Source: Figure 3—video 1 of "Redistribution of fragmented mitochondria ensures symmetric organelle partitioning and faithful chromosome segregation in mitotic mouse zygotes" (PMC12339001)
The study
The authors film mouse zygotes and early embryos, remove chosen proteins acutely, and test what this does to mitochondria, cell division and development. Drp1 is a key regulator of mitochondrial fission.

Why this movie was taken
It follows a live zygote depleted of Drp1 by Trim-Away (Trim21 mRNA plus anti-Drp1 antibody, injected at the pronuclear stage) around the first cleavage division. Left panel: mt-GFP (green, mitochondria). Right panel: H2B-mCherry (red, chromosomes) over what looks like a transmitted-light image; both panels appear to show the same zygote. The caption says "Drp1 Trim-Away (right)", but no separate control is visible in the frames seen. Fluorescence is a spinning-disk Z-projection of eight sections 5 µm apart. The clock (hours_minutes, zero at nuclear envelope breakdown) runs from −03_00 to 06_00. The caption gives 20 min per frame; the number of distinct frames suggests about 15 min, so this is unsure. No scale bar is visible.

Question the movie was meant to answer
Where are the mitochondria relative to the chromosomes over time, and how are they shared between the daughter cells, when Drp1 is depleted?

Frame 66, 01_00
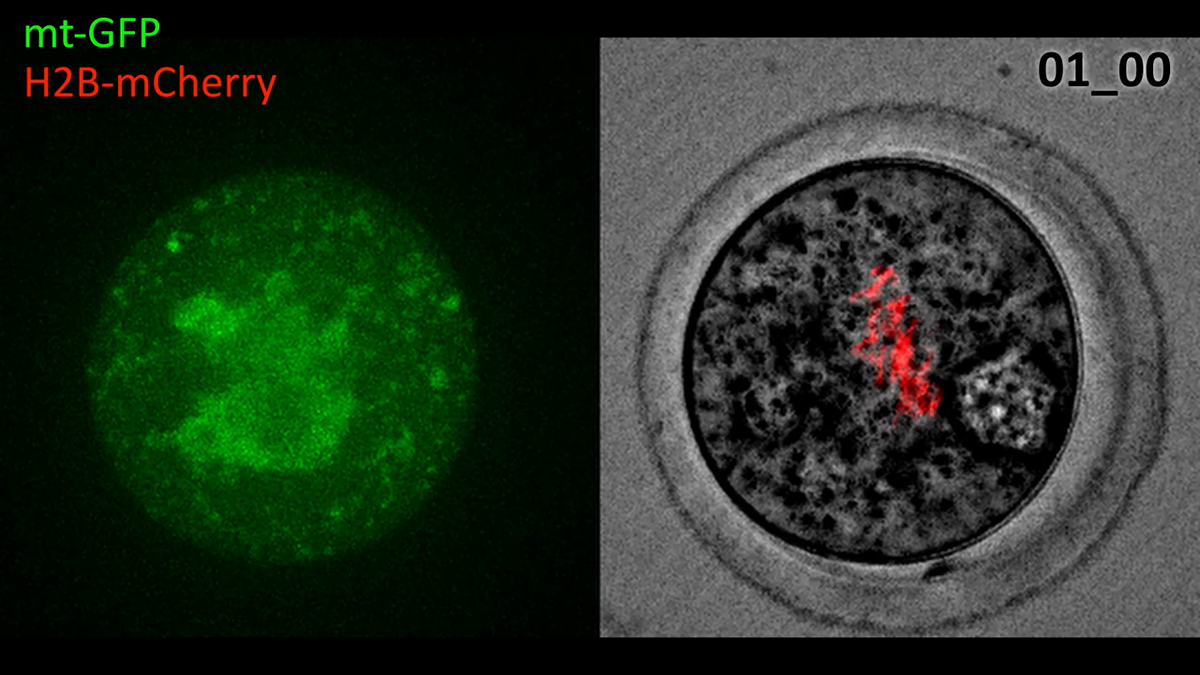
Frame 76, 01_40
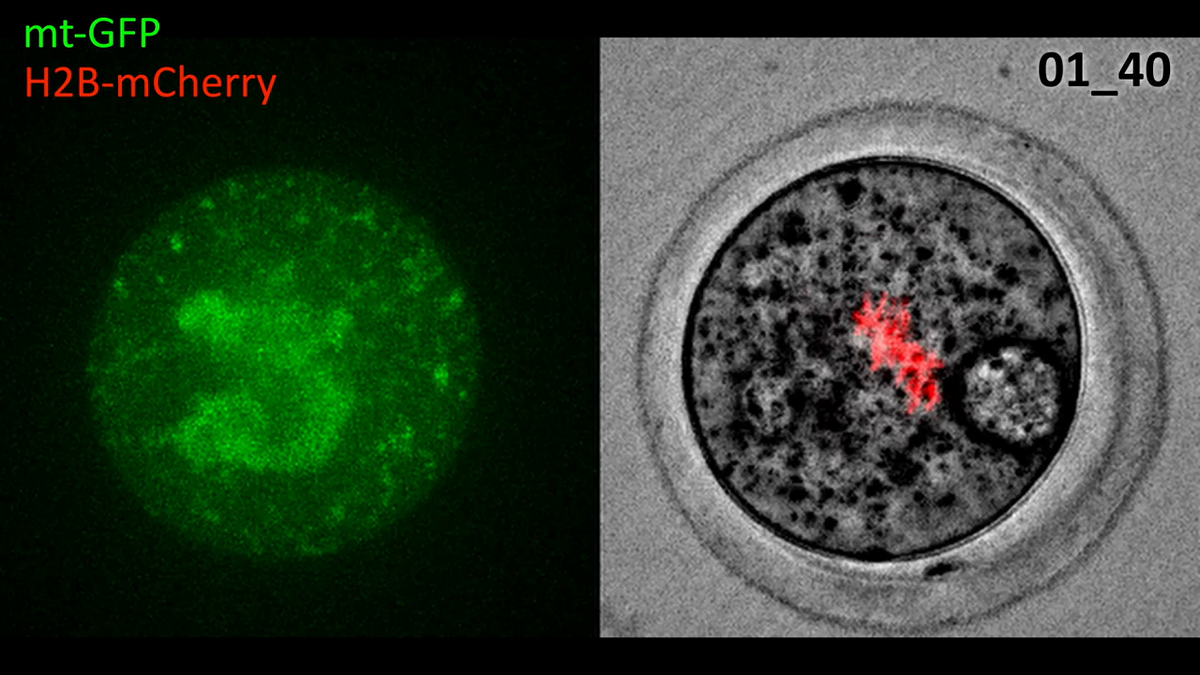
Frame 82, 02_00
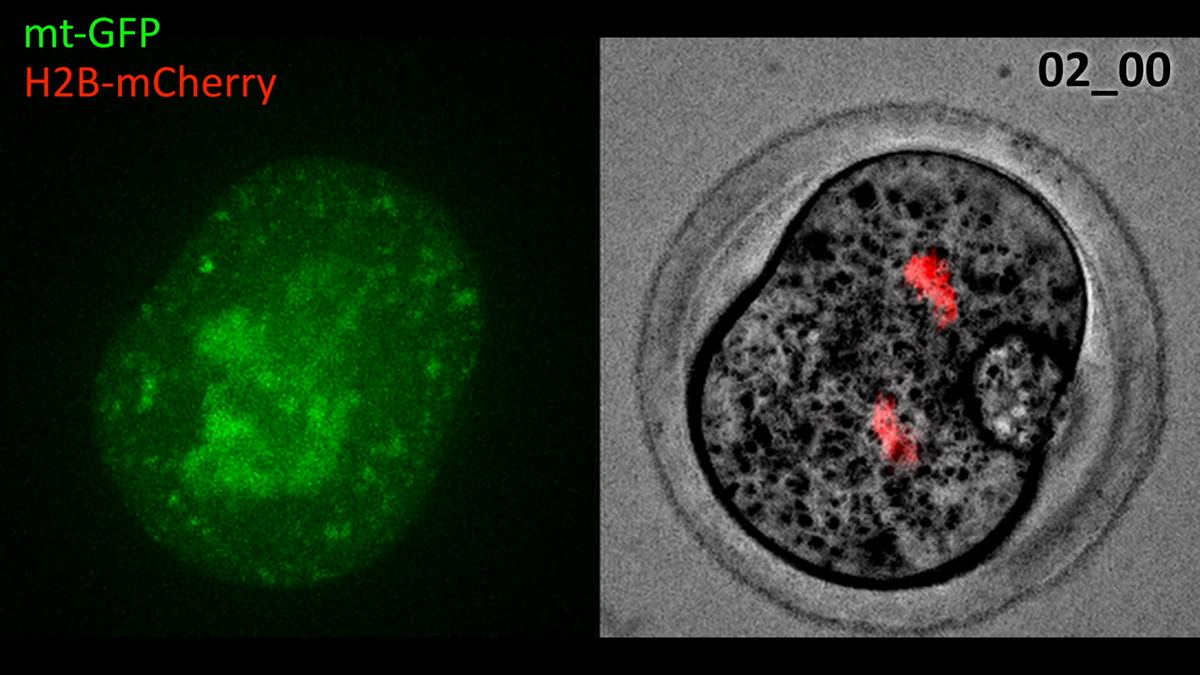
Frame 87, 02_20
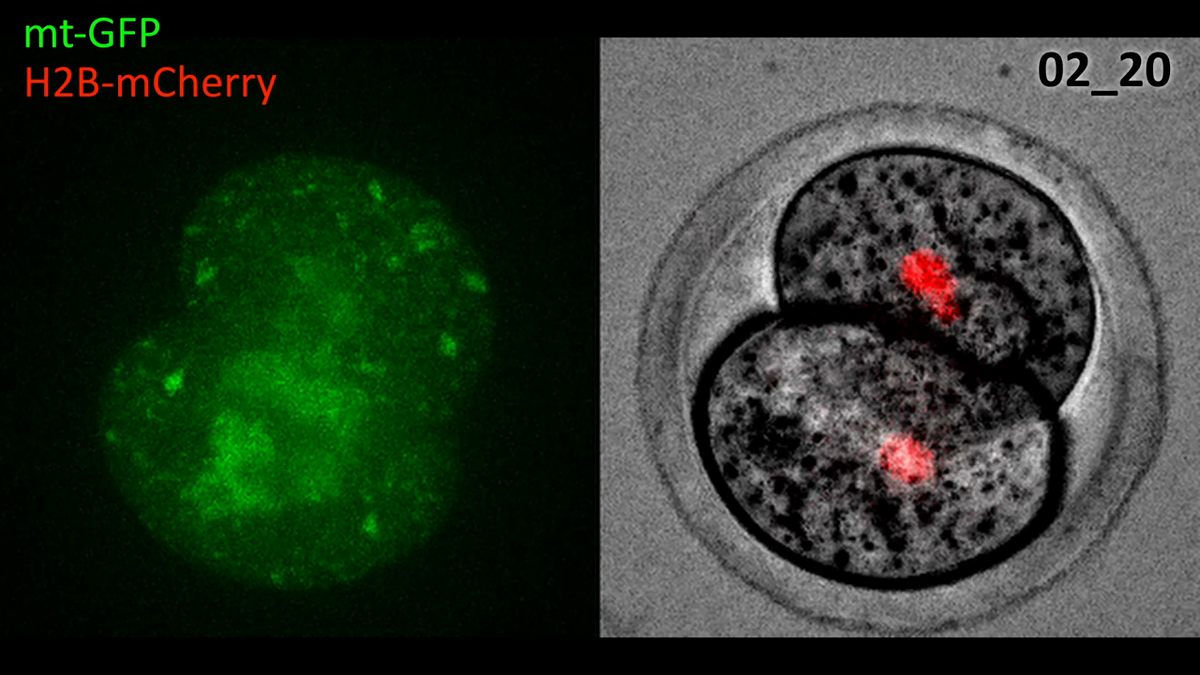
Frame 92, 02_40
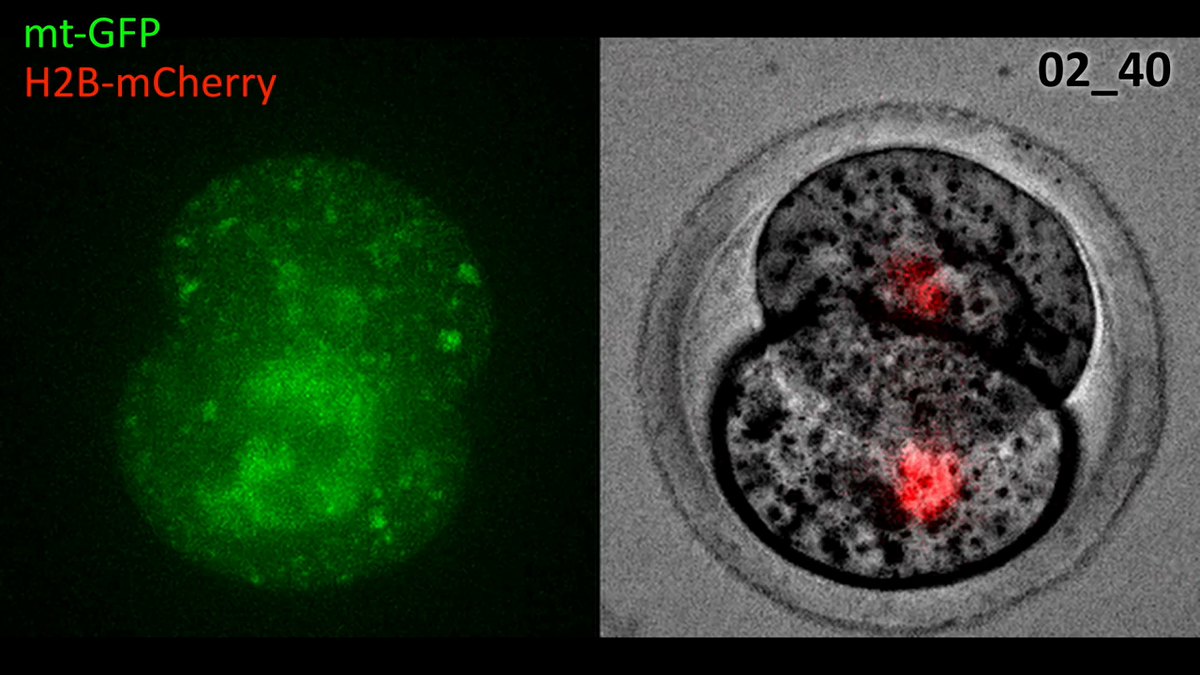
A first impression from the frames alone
A two-part chromatin arrangement recurs from the shared band into the daughters. Seen: the band at 01_00 has a dense end beside the polar body and a loose, fanned end. Both sets are unevenly thick at 02_00, the sister's set at 02_20 has a fat part and a narrow tail, and it looks two-lobed at 02_40. From about 04_00, and most clearly at 06_00, the mitochondria-rich daughter's nucleus has a bright lobe and a dimmer one. Known: parental genomes in mouse zygotes can keep separate spindles and territories through the first division. Inference: the genomes may have stayed side by side throughout, with incomplete joining in at least one daughter. The two-part form does not persist in every frame, and the sister ends with a single rounded mass, so tilt and focus remain strong alternatives.

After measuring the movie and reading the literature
Two-lobed nucleus is largely a lighting step
In one mouse embryo lacking the mitochondrial fission protein Drp1, the bright and dim halves of a daughter nucleus come largely from the transmitted-light picture beneath the red signal, although a small late dent is real and two nuclei pressed together cannot be ruled out.

The question was whether the two parental genomes stay visibly side by side from the chromosome band into the daughter nuclei of a Drp1-depleted mouse zygote. That cannot be settled here: there is no nuclear-envelope or parental marker and no depth stack, and my count of chromatin bodies fails its control, merging two touching pronuclei of a normal zygote in 6 of 6 frames at the working threshold.

The beginning is real. Two chromosome clusters lie apart after envelope breakdown, then meet in one band with a fanned and a compact end. Both non-Drp1 movies also start with two clusters that join, as expected of mouse zygotes. At anaphase one of the two sets is clearly wedge-shaped, and it goes to the mitochondria-poor daughter. The nucleus later called two-lobed came from the even set, which weakens the proposed chain.

The end is largely a display effect. Red is laid over a transmitted-light image with a light/dark step running through this nucleus. Where the step outside could be fitted on the right side, 5 of 9 frames, it lies close to the lobe boundary. In red alone the lower/upper ratio is 1.00-1.10 in 7 of 9 frames. A simulated uniform nucleus on the same background shows the lobes, while true lobes survive subtraction.

Not all of it is lighting. At 06_00, the frame the first reader found clearest, the red ratio is 1.19-1.20, slightly above the control maximum of 1.17, and the overlay contrast exceeds the uniform simulation (1.76 against 1.63). The sister nucleus, called single, has a gradient just as large (1.21). The nucleus also gains an indentation: solidity 0.920-0.948 against 0.968-0.983 in controls, a value shared by touching pronuclei. Two abutting nuclei therefore remain possible, about 20%. The dent faces the brightest mitochondrial clump in 24 of 24 frame/threshold combinations, but these are one nucleus measured repeatedly. Pressure from the clump is a guess; rotation and focus are at least as likely.

The source paper uses this embryo in Fig 3A, where the last panel shows the same lobes over transmitted light, and reports binucleation in 32/43 Drp1-depleted embryos and two spindles in 17/31. Fig 4-supplement 1B shows abutting nuclei in one daughter of another depleted embryo. Were this embryo a case of incomplete joining, it would be an instance of what the paper already describes. A lamin marker and fine z-steps would decide.

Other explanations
A. Incomplete joining, two abutting or lobed nuclei. For: solidity at 06_00 matches touching pronuclei; red excess at 06_00; binucleation common after Drp1 loss in the paper, and Fig 4-supp 1B shows a Drp1-depleted embryo with two adjacent nuclei in one cell and one in the other. Against: the wedge-shaped anaphase set enters the other daughter, whose nucleus is round; smooth nucleus at 04_20; sets joined at metaphase. About 20%.
B. For the dent only: a mitochondrial clump presses on the nucleus. For: dent points within one of twelve sectors of the brightest mt-GFP sector in 24 of 24 frame/threshold combinations (8 frames of ONE nucleus, not independent); clump beside/over a nucleus in Fig 4-supp 1B. Against: one embryo, very small dent at frame 138, no force or depth test. About 35%.
C. For the dent and gradient: rotation, tilt or focus with 5 µm steps; the sister visibly dims at 02_40-03_20. Against: no direct test. About 45%.

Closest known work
PMC12339001 (opened, source): nearest; unjoined parental sets and binucleation after Drp1 loss, and this embryo in Fig 3A. Same: treatment and outcome class of rival A. Different: here the sets join. PMC8563290 (opened): dual spindles in bovine zygotes; its introduction states that mouse parental genomes stay separate through the first mitosis and misalignment gives binucleation (Reichmann 2018b, not opened). Same: side-by-side genomes; different: marked spindles. PMC9528162 and PMC7544505 (abstracts only): parental genomes parting to different bovine blastomeres; unmerged genomes in worm embryos. What is left as new: at most a late dent facing a mitochondrial clump in one nucleus.

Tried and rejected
Body count by threshold: rejected as evidence against two touching nuclei (failed control). Flank step fitting: right flank usable in 5 of 9 frames. Band asymmetry as Drp1-specific: rejected, the normal zygote reaches 46.0/35.1 at frame 65, when its sets are joining. Fig5-video2 body count in a check returned nothing (red not measurable there by that method), so it is not counted. Pixel areas in the low-resolution Myo19 movie were not compared.

